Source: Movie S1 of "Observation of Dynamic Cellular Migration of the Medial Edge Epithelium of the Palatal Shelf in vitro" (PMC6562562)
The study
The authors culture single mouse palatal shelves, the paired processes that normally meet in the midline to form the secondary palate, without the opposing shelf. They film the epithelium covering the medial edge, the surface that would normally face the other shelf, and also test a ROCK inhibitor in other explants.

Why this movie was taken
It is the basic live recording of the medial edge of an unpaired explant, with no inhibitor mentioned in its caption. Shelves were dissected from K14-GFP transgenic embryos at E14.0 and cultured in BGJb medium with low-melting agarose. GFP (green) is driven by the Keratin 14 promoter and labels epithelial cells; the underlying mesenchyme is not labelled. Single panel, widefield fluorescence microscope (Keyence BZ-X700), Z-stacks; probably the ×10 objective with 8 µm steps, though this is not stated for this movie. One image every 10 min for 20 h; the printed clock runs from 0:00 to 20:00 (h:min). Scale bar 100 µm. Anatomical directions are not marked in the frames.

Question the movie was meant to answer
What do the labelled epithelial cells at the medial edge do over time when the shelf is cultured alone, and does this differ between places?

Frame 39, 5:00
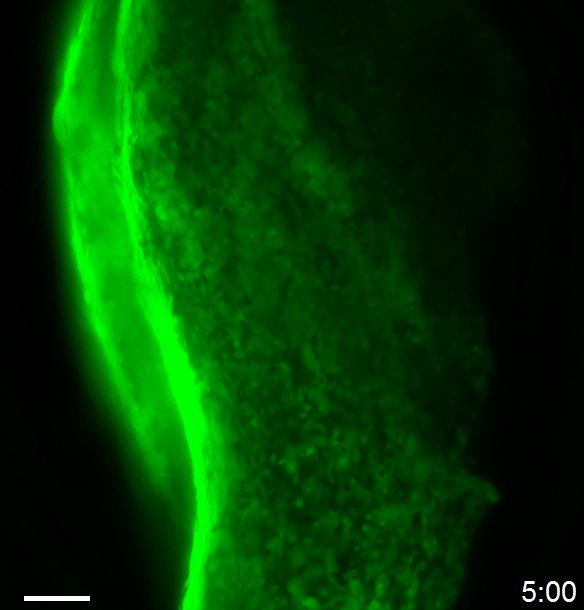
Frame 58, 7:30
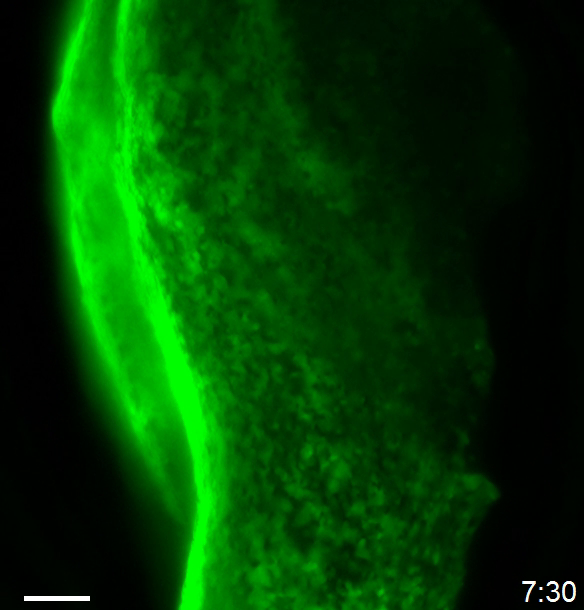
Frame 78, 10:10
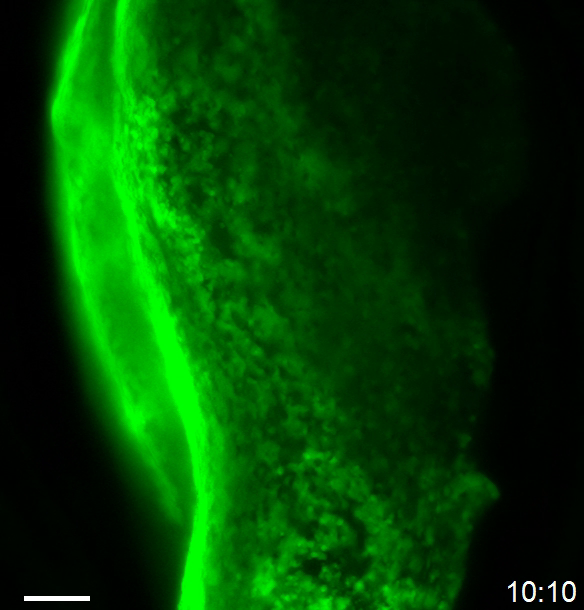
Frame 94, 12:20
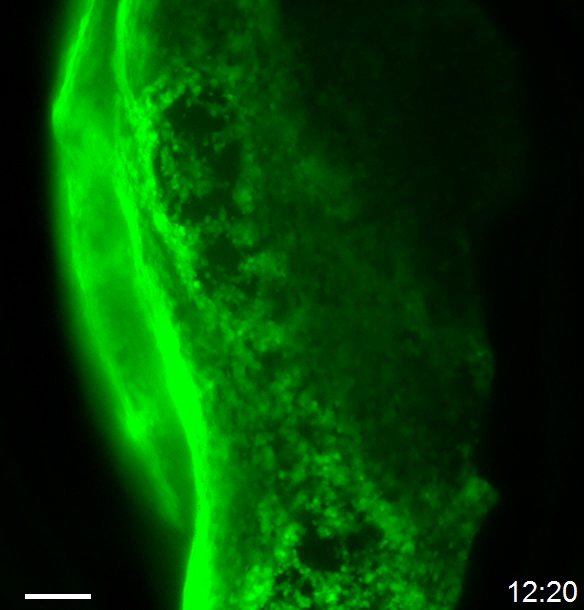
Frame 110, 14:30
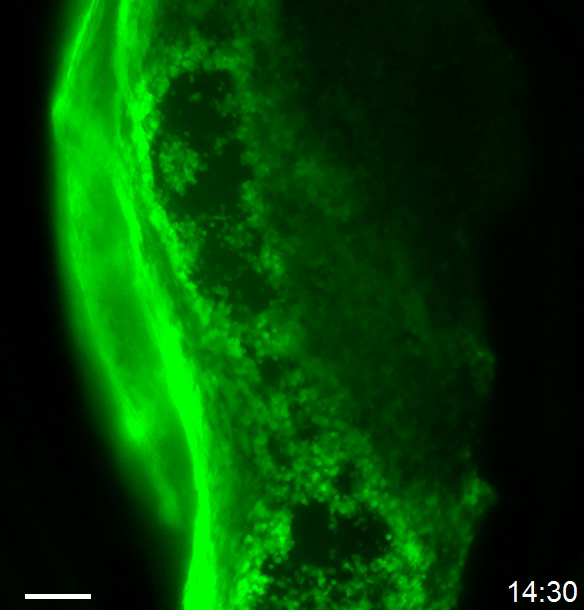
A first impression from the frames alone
The sheet tears where cells gather, while the region that supplies cells holds for hours. Seen: patches stream from the middle toward the lower site from about 2:40 to 10:10. The lower hole then opens inside the resulting bright network (small spots by 10:10, clear gap by 12:20), and nearby cells reverse away from it. The middle, which had been sending cells out, does not open until about 13:50 and keeps the last bridge. Passive stretching would be expected to tear the depleted region first. Inference: the gathering site may be a focus of contraction or of adhesion loss that draws cells in and then fails locally. Alternatively, cells pile up into clumps at the expense of the spaces between them, so the local mean rises while the minimum cover falls.

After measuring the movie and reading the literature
Palate edge epithelium gathers before holes open
In one unpaired mouse palatal shelf, most of the edge strip that later opens appeared to draw together for hours beforehand while its nasal flank appeared to spread, but how much a spot gathered did not predict when holes opened, and the late-opening middle gathered about as much as the lower hole site.

The tests that would decide this come first. The contrast between strip and flank does not repeat significantly in either other movie (S2 p=0.10, S3 p=0.52), though neither starts from an intact sheet. Depth, mesenchymal motion, adhesion and contraction could not be measured. Everything below rests on one explant.

The first reader proposed that the epithelium tears where cells gather, while the middle that supplies those cells holds. The motion exists. After duplicates and one stage jump were corrected, two flow methods agree that texture drifts toward the lower site at 3-8 um/h and that this site converges by 5-7 % per hour between 5 and 9 h. Nearby flow then reverses as the hole appears. The middle opens about 2.5-3 h later.

The interpretation does not hold. Middle tracers move 16-19 um, the lower site is some 300 um away, and none arrive. The middle converges nearly as much as the lower site (area ratios 0.79 and 0.76). Of three early-opening sites, one had no net convergence (1.01). Across the strip, convergence hardly ranks opening time (rho 0.20 and 0.11). Early pixels do converge slightly more than late ones, a small point for the reader.

What remains is broader and more modest. Most of the strip that later opens draws together beforehand: 34 of 42 overlapping blocks early and 32 of 42 later, against spreading in 22 of 26 and 21 of 26 blocks outside. The flow map agrees (-16% against +25%; shift p=0.001). A stricter mask weakens the count to 20 of 31 and 18 of 31, although its mean remains negative (p=0.019).

Velocity falls gradually across the flank rather than in a step, which argues against a static background. But flank brightness stays constant while its measured area grows 46%, and the edge is curved in section (Fig. 3). Apparent spreading may therefore come partly from tissue turning toward the camera.

The paper shows this explant in Fig. 2, with two sites, bulging, gaps and the late middle; other explants and Fig. S1 suggest the sites are patterned. It does not report the earlier flow. Kim et al. described convergence followed by actomyosin-dependent breakage in paired shelves. Strip-wide convergence without a partner would be a modest new case; several explants imaged in depth from an intact sheet would be needed to establish it.

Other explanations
1. Local convergence focus causes the tear (reader), about 8%. For: lower site converges then opens; slight excess convergence in early-opening pixels. Against: middle converges equally and opens later; one of three early sites had no net convergence.
2. Clumping at the expense of spaces (reader's alternative), about 50%, compatible with the best explanation. For: CV at the lower site doubles while the mean rises. Against: the dimmest 5% do not darken until about 11-12 h; CV does not rank opening time (rho 0.03 at 4 h, -0.11 at 8 h).
3. Passive stretch tears the thinnest region, about 5%. Against: the apparently stretching flank stays covered.
4. Curved-surface foreshortening, about 25% as a major part of the strip/flank contrast. For: tissue moving from a sloping flank onto the facing surface would look as if it spreads without stretching; the edge is curved; flank brightness stays 53-55 while measured area rises 46%. Against: convergence at the lower site is local, and drift along the strip is not explained. Needs the original Z-stacks; could not be run.
5. Moving texture over a static background, about 10%. Against: velocity falls gradually over about 80-100 px (120-150 um) from the strip edge, wider than the 29-px window, at match quality 0.9. This does not identify the layer.
6. Whole-tissue deformation or mesenchymal push, about 15% as main cause. Against: oral band area ratio 0.97 and drift 0.3 px or less. Not excluded, as mesenchyme is unlabelled; the authors raise such a push.

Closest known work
Nearest: PMC4388528 (Kim 2015; passages opened). In paired shelves the seam epithelium converges by intercalation, then breaks into islands beside contracting actin cables, requiring ROCK/myosin II. Same: convergence before breakage. Differs: two joined shelves; no map of convergence against first break. Left as new: apparent strip-wide convergence before the first hole on an unpaired shelf, in one explant.
PMC6562562 (source, opened): same explant; sites, bulging, gaps and late middle reported; earlier flow not measured.
PMC9188751 (passages opened): breaks in the seam enlarge into streaming, actomyosin-dependent trails; it warns that unpaired culture gives different patterns.
PMC10008632 (passages opened): contractile smooth-muscle sheets open holes, modelled as fracture then dewetting; different cells.
PMC13469578, PMC7566916, PMC8862740: search results only, not opened. Takigawa and Shiota 2004 and Charoenchaikorn 2009, the older unpaired-shelf papers, were not read, so the novelty check is incomplete.

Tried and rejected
Ranking opening time by early convergence, CV at 4 h or 8 h, or mean signal at 8 h (rho -0.21, p=0.04): nothing usable. Relative brightening gave rho -0.28, p=0.005 on dependent blocks, and is confounded by brightness. The first S2 comparison was contaminated by the rim of an existing hole; excluding rims left p=0.10-0.12, and S3 0.22-0.52. The independent mask weakened the block count (20/31, 18/31). Not run: three-dimensional flow, mesenchymal motion, adhesion or myosin reporters, cuts, and more explants from an intact start.

